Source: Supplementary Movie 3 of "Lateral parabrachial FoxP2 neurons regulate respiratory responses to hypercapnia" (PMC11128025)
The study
The authors record and manipulate neurons expressing the transcription factor FoxP2 in the lateral parabrachial nucleus of male mice, and measure breathing, sleep state and arousal when inhaled CO2 is raised, as a model of sleep apnea.

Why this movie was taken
To follow individual neurons in a freely behaving mouse. FoxP2-Cre mice received Cre-dependent GCaMP6s (brighter when calcium rises), imaged with a head-mounted miniature microscope through an implanted GRIN lens. In these experiments 8% CO2 was given for 30 s in a plethysmograph, and trials in which the mouse stayed in NREM sleep were used. It is a screen recording of the analysis software. Upper left: chamber CO2 signal against time (s). Upper right: motion-corrected raw fluorescence. Lower right: same field as DF/F, with coloured outlines around chosen cells. Lower left: DF/F traces of four cells, colour-matched to outlines. Vertical line: current time. The clock runs from about 3246 to 3358 s; playback is marked 2x when running. No scale bar.

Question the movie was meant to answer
Does calcium in individual neurons change around a CO2 exposure, and if so, when and in which cells?

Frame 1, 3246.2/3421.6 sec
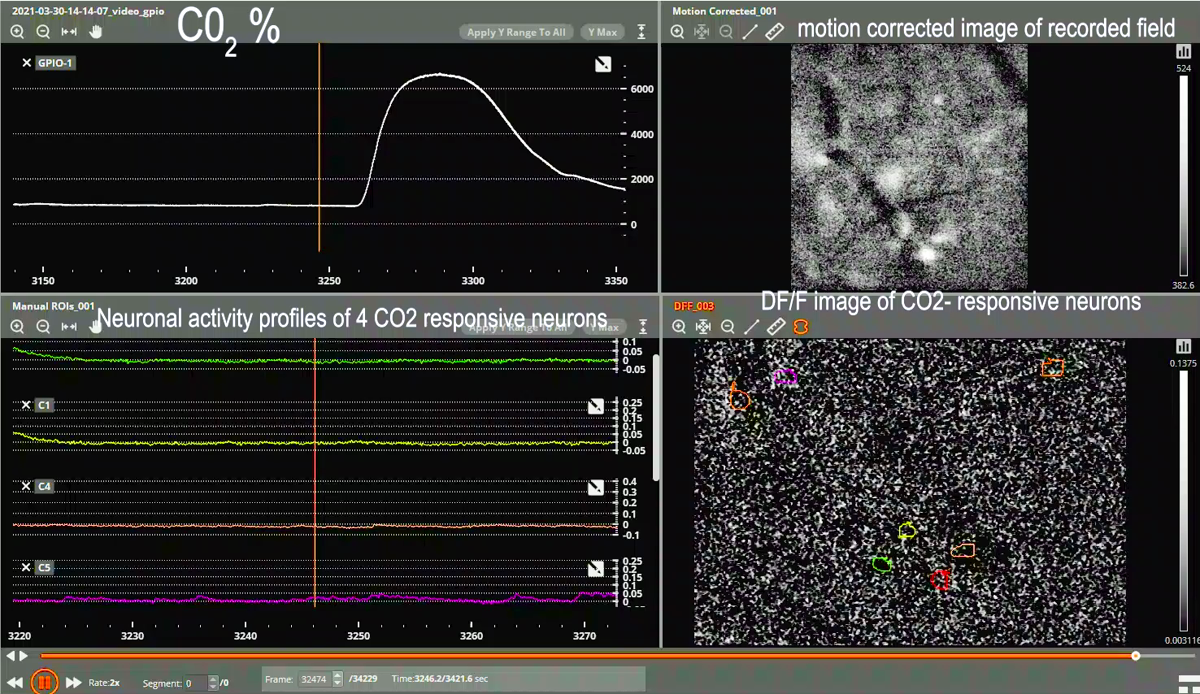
FoxP2 neurons of the lateral parabrachial nucleus sit in the dorsolateral pons, between the brain's CO2 sensors and its breathing network. From other work, chemosensory signals reach this region from the retrotrapezoid nucleus and the nucleus of the solitary tract, and glutamatergic FoxP2 cells of its lateral crescent and the adjoining Kölliker-Fuse nucleus project to medullary respiratory centres (PMC6497806). They are therefore placed to turn rising CO2 into stronger breathing, whereas neighbouring CGRP neurons are better known for waking the animal. GCaMP6s reports calcium entering as these cells fire, smoothing spikes over a second or more. The raw field shows bright, blurred somata among dark, branching blood vessels, but resting brightness alone does not reveal activity.

At present the neurons are at a quiet baseline: chamber CO2 is flat, about 14 s before its rise, and no outlined cell stands out from the DF/F noise. C1 and the cell plotted above it were not always so quiet. Both traces enter the plot near 0.06 DF/F at about 3220 s and decay to zero by about 3224 to 3225 s, the tail of an event without added CO2. C4 is flat, and C5 shows only low ripples, perhaps sparse firing. CO2 is plotted in uncalibrated sensor units, and nothing here shows sleep state or breathing. The test is whether, and when, each cell departs from this baseline.

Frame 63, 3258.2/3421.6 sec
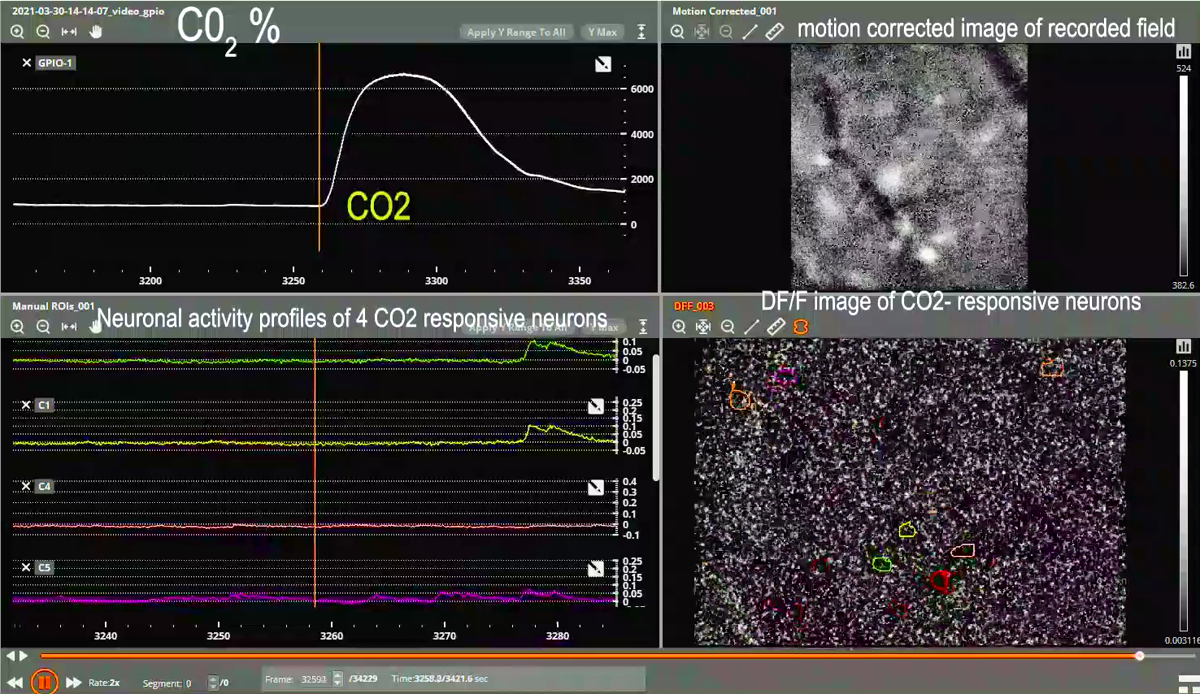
The FoxP2 neurons are not silent without added CO2. An outlined but untraced cell next to C4 fires a burst: its soma brightens well above the DF/F noise from about 3248 s, stays bright to about 3251 s and is dark again by about 3253 s. A short process leading from it brightens in the raw image too. A rise confined to one cell while its close neighbours stay dark argues against head movement, and the fading fits GCaMP6s slowly releasing calcium after a run of spikes. C4 shows a tiny bump near 3251 to 3253 s, possibly scattered light.

A second neuron, a large soma outside any outline on the C5 side of the field, brightens near 3253 s and fades over the next four or five seconds. C5 ripples weakly around 3252 s, with faint brightening in its outline, consistent with sparse firing; C1 and the cell above it stay flat.

Both bursts began before the chamber CO2 rise, by roughly 12 and 7 s, so the stimulus cannot have caused them. They may reflect ongoing breathing or sleep-related input. CO2 is now about to rise, so a response must be judged against this spontaneous activity.

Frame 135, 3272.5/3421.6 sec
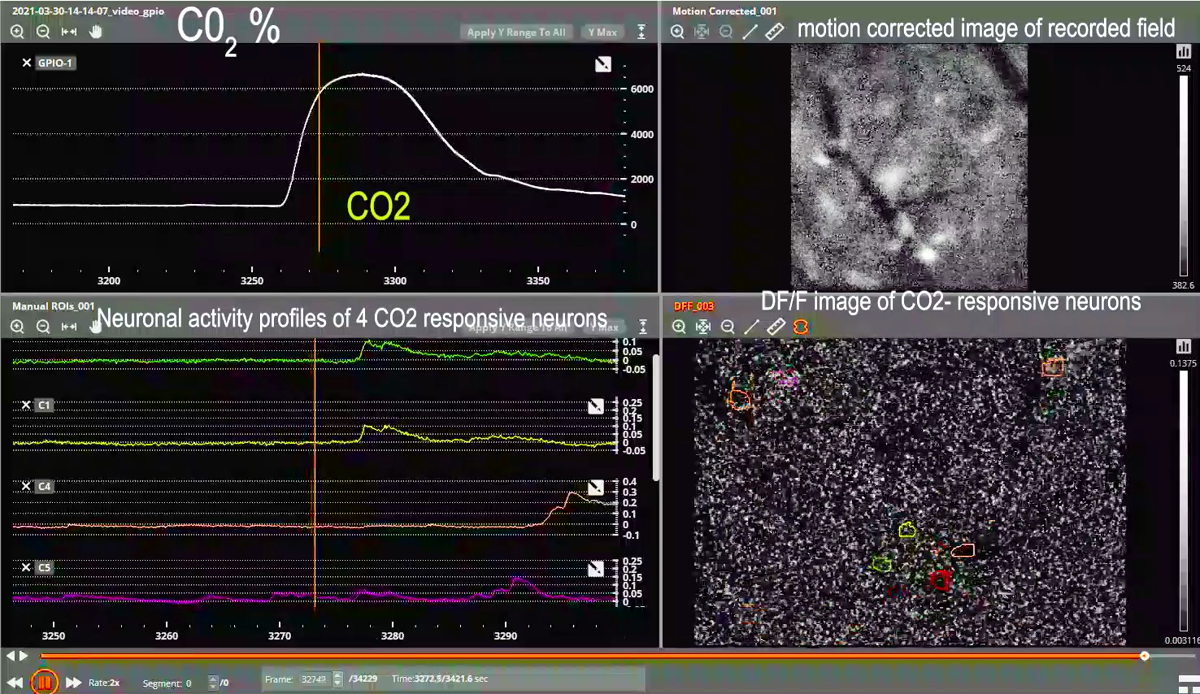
The four traced FoxP2 neurons have not yet clearly responded, although the chamber signal began climbing at about 3260 s and has covered over four-fifths of its rise. C1, the cell plotted above it and C4 stay at baseline, and the red-outlined soma does not burst again. C5 alone is active: its soma brightens modestly near 3264 s and again around 3270 s. These ripples resemble its pre-CO2 activity, so they may be spontaneous rather than the start of a response.

This silence suggests that the cells do not follow chamber gas directly. Inhaled CO2 must first raise arterial and brain CO2 and acidify the chemosensors, and their drive probably has to build before FoxP2 cells fire enough to move GCaMP6s. Sensor and gas-mixing lags blur the exact delay. The traces plotted ahead place the first clear rises, in C1 and the cell above it, near 3277 s, with C5 and C4 over ten seconds later.

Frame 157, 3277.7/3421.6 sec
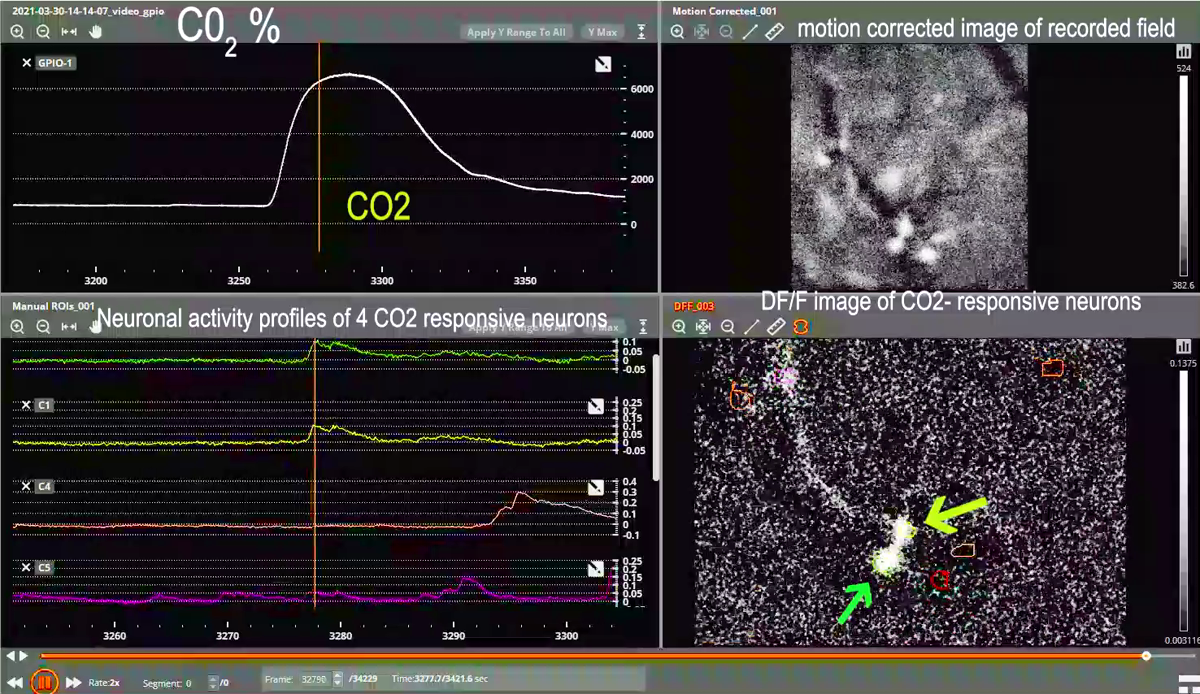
The FoxP2 neurons now give their first strong activity under CO2. C1 and the cell plotted above it, marked by the arrows, jump together from baseline to about 0.1 DF/F near 3277 s, some 17 s after the chamber signal began rising and close to its plateau. The raw image brightens at both sites too.

They probably belong to one neuron. As the glow rises, three thin processes fan out from C1's position: a long one curves up alongside the vessel and through C5's outline, and two shorter ones run the other way. The arrangement looks like a soma, the cell plotted above C1, with a thick stem at C1 giving off dendrites. Calcium filling soma and dendrites together would make the two traces nearly identical, although two overlapping cells firing in step are not excluded. The processes brighten while the vessels stay in place, which argues against tissue movement.

C5's trace rises to about 0.06 at the same moment, at least partly because the long process crosses it; C5 itself may also fire weakly. C4 stays flat, so recruitment is selective. The outlined cell next to C4 flickered around 3274 s and had faded before the pair lit up; because it also fired before CO2, that burst may be spontaneous.

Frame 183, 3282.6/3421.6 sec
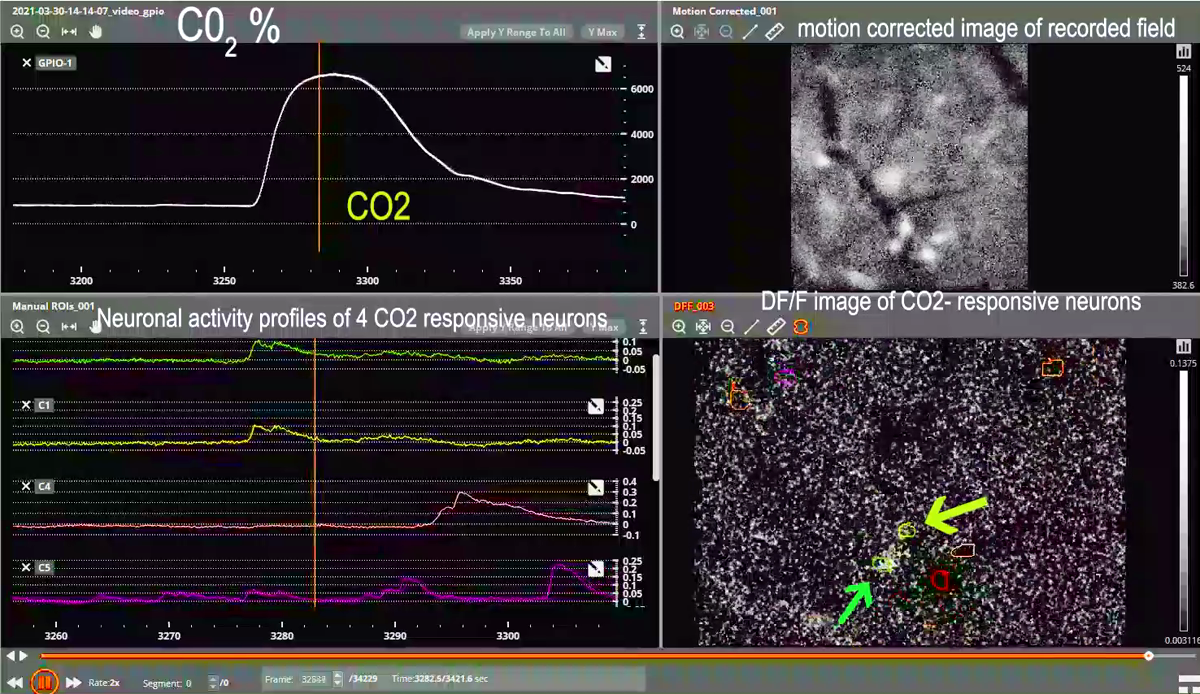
The paired sites fire a short bout rather than responding for as long as CO2 stays high. C1 and the cell plotted above it hold near 0.1 DF/F for about two seconds, with a second bump near 3279.5 to 3280 s, then decay most of the way to baseline by 3282.6 s, while chamber CO2 is still creeping toward its peak. Gas removal therefore cannot explain the decline. Firing probably dropped after the first seconds, through adaptation, inhibition or fading input, and the slow tail fits GCaMP6s releasing calcium.

The long curved process dims between the two bumps, brightens again with the second and then fades. Following the soma's ups and downs is what a calcium-filled dendrite of this neuron should do. The thin process fades before the soma, and C1's position dims slightly before its partner's. That order fits a thick dendritic stem clearing calcium faster than a soma, as well as it fits two cells.

C5's outline also brightens twice, near 3277 and 3280 s, in step with the process that crosses it, so its trace here cannot be read as purely its own firing. C4 stays flat and the outlined cell next to it stays dark: recruitment remains sparse.

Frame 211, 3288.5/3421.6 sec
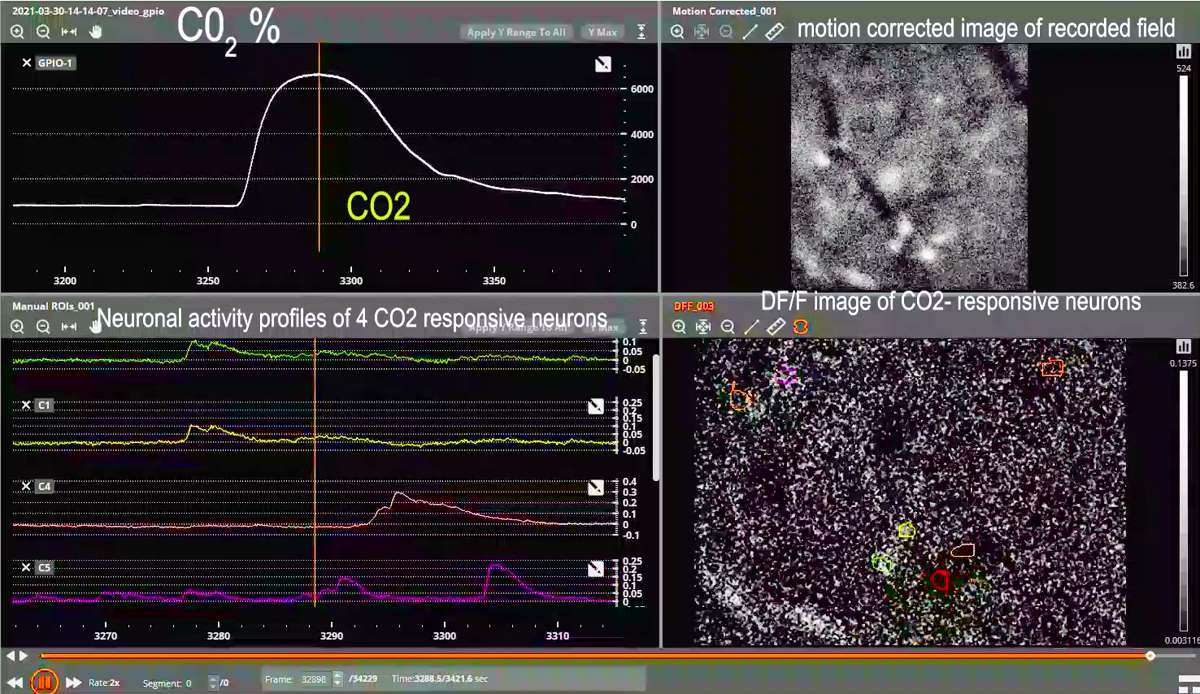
As chamber CO2 crests near 3288 s, two of the traced sites become active together. C5 begins a new bout: its soma brightens within its outline near 3287 s as its trace lifts to about 0.05, and the plotted curve climbs further to about 3291 s. C1 and its partner, whose glow had lingered weakly, strengthen at the same time, from about 3287 s, with small shared trace bumps. Unlike at 3277 s, the glow in C5's outline is now confined to its soma, so both neurons seem to be driven at once. Common excitatory input still building with CO2 would explain this, but C5's earlier ripples leave chance timing possible.

C4 stays flat even at maximum CO2, so chamber level alone does not set when a cell fires.

Beside the outlined cell nearest C5, a patch glows from about 3283 to 3287 s, then weakens. It lies partly outside the outline, so it may be a neighbouring cell. A broad curved band along the field's edge brightens slowly over many seconds, which looks more like a gradual tissue or focus change than firing.

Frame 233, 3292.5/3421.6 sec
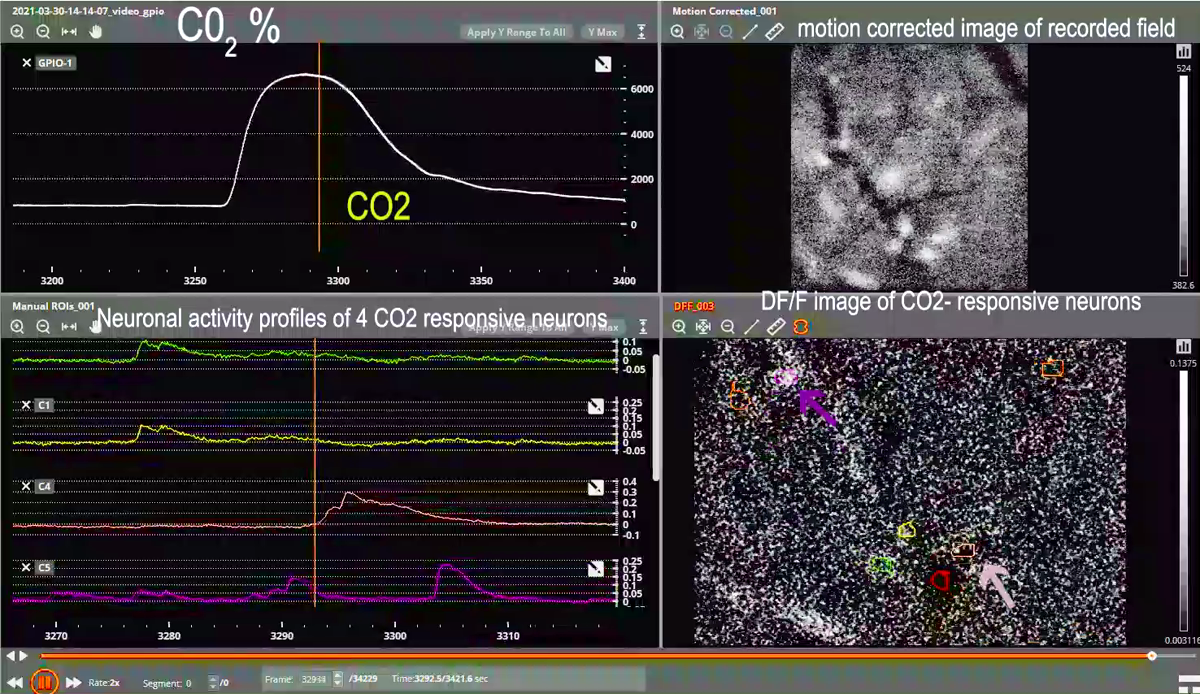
C5 passes the peak of a short bout at the CO2 crest while C4 is only now being recruited. C5's soma brightens strongly around 3290 to 3291 s and its trace peaks near 0.14 DF/F. By 3292.5 s it is dimming, with the trace roughly halved, as firing drops and GCaMP6s releases calcium. This is larger than any of its pre-CO2 ripples, which strengthens the case for CO2-related drive, though one trial cannot prove it.

C1 and its partner share a weak second rise, about 0.04 DF/F near 3289 to 3290 s, that overlaps C5's bout and then fades. The overlap suggests some common input, with each cell adding its own timing and strength.

Two unselected structures also light up. A compact soma beside C4 glows near 3290 to 3291 s while C4's trace stays flat, so it is probably a separate neuron. A long thin process passing close to C5 starts to brighten at the end, adding glow beyond C5's outline; the vessels barely move, so it is probably another cell's neurite.

C4's arrow is up, but its outline is still dark and its trace is just leaving baseline, over 30 s after the chamber signal began rising. Chamber CO2 has barely begun to fall; slow chemosensory or network build-up could explain C4's lateness.

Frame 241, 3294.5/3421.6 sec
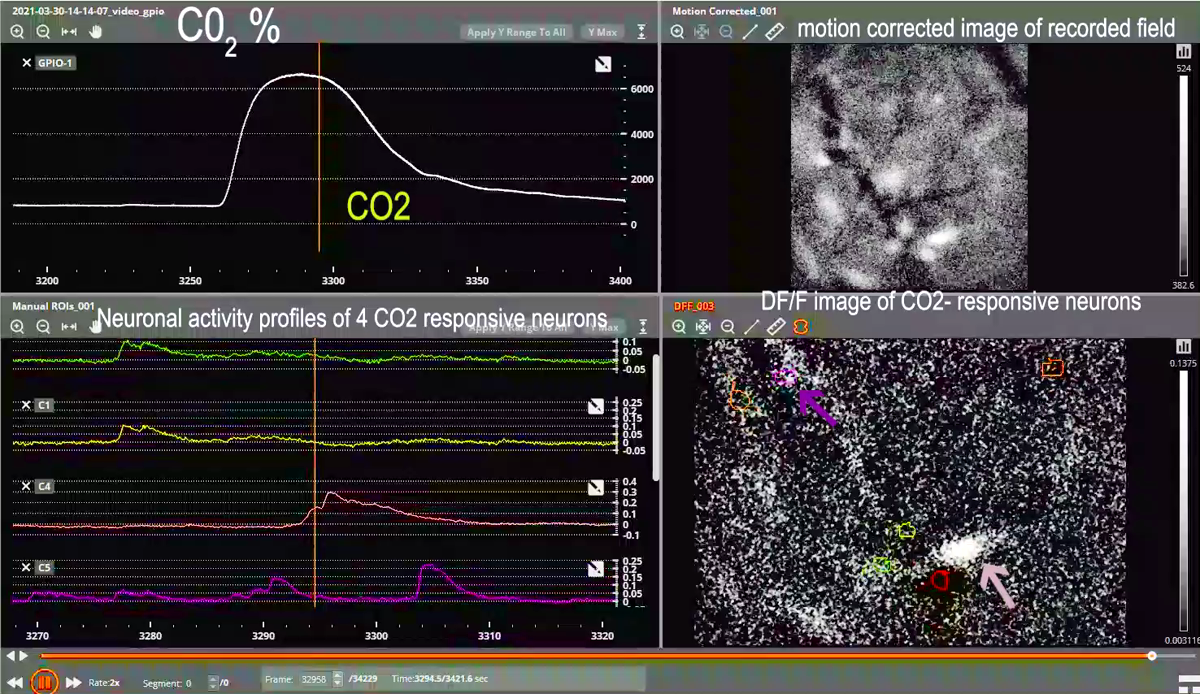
C4 now fires strongly, the last of the four traced FoxP2 neurons to join and the brightest so far. From darkness at 3292.5 s its soma first glows faintly, then within about a second fills and overflows its outline, as its trace climbs to roughly 0.15 DF/F; the raw image brightens there too. The trace then pauses on a shoulder before a plotted second step to about 0.3, which suggests successive runs of spikes adding calcium before GCaMP6s can release it. The DF/F display is already near saturation, so the trace is the better gauge of size.

The glow tapers into thin extensions at both ends of the soma, as expected of a bipolar cell whose proximal dendrites fill with calcium. The adjacent outlined cell stays dark, so the drive is still selective.

C4 is not alone. The long thin process near C5 reaches its brightest near 3294 s, ahead of C4's plotted peak, so it probably belongs to a different neuron. The large unselected soma that burst before CO2 also begins to brighten.

C5 continues to fade, and C1 stays near baseline, with only faint glow in its partner. Chamber CO2 has barely dropped, so C4's delayed input arrives while the gas is still high.

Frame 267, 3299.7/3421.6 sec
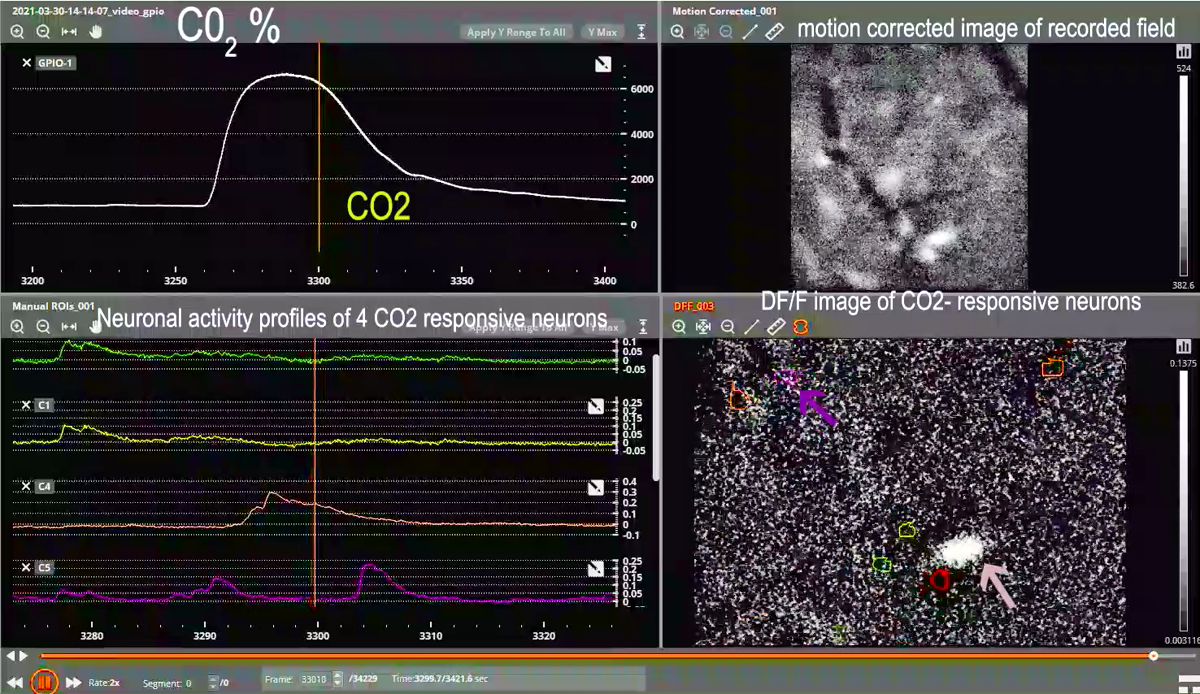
C4's bout peaks and then winds down slowly. Its trace takes the second step to about 0.3 DF/F near 3296 s, drops quickly to about 0.2, then sags so gently that it is still well above baseline at 3299.7 s. C5's previous bout faded within about three seconds, so GCaMP6s clearance alone probably does not explain this tail. C4 may keep firing at a lower rate, though a larger calcium load could also clear more slowly. Chamber CO2 has only begun to fall, so C4 leaves its peak before the gas is substantially withdrawn.

C4's processes are most visible around the peak, then drop out and leave a compact soma, as expected if thin dendrites carry a weaker signal and clear calcium sooner.

The large unselected soma on the C5 side of the field fires with C4, peaking near 3296 s and fading to near baseline by about 3300 s. Two cells rising together suggests shared input, but the larger soma also burst before CO2, so the pairing may be chance. The long thin process near C5 fades over the same seconds, and the patch beside the outlined cell nearest C5 glows again, strongest near 3296 s.

C1, its partner and C5 stay near baseline, so this activity does not visibly recruit them.

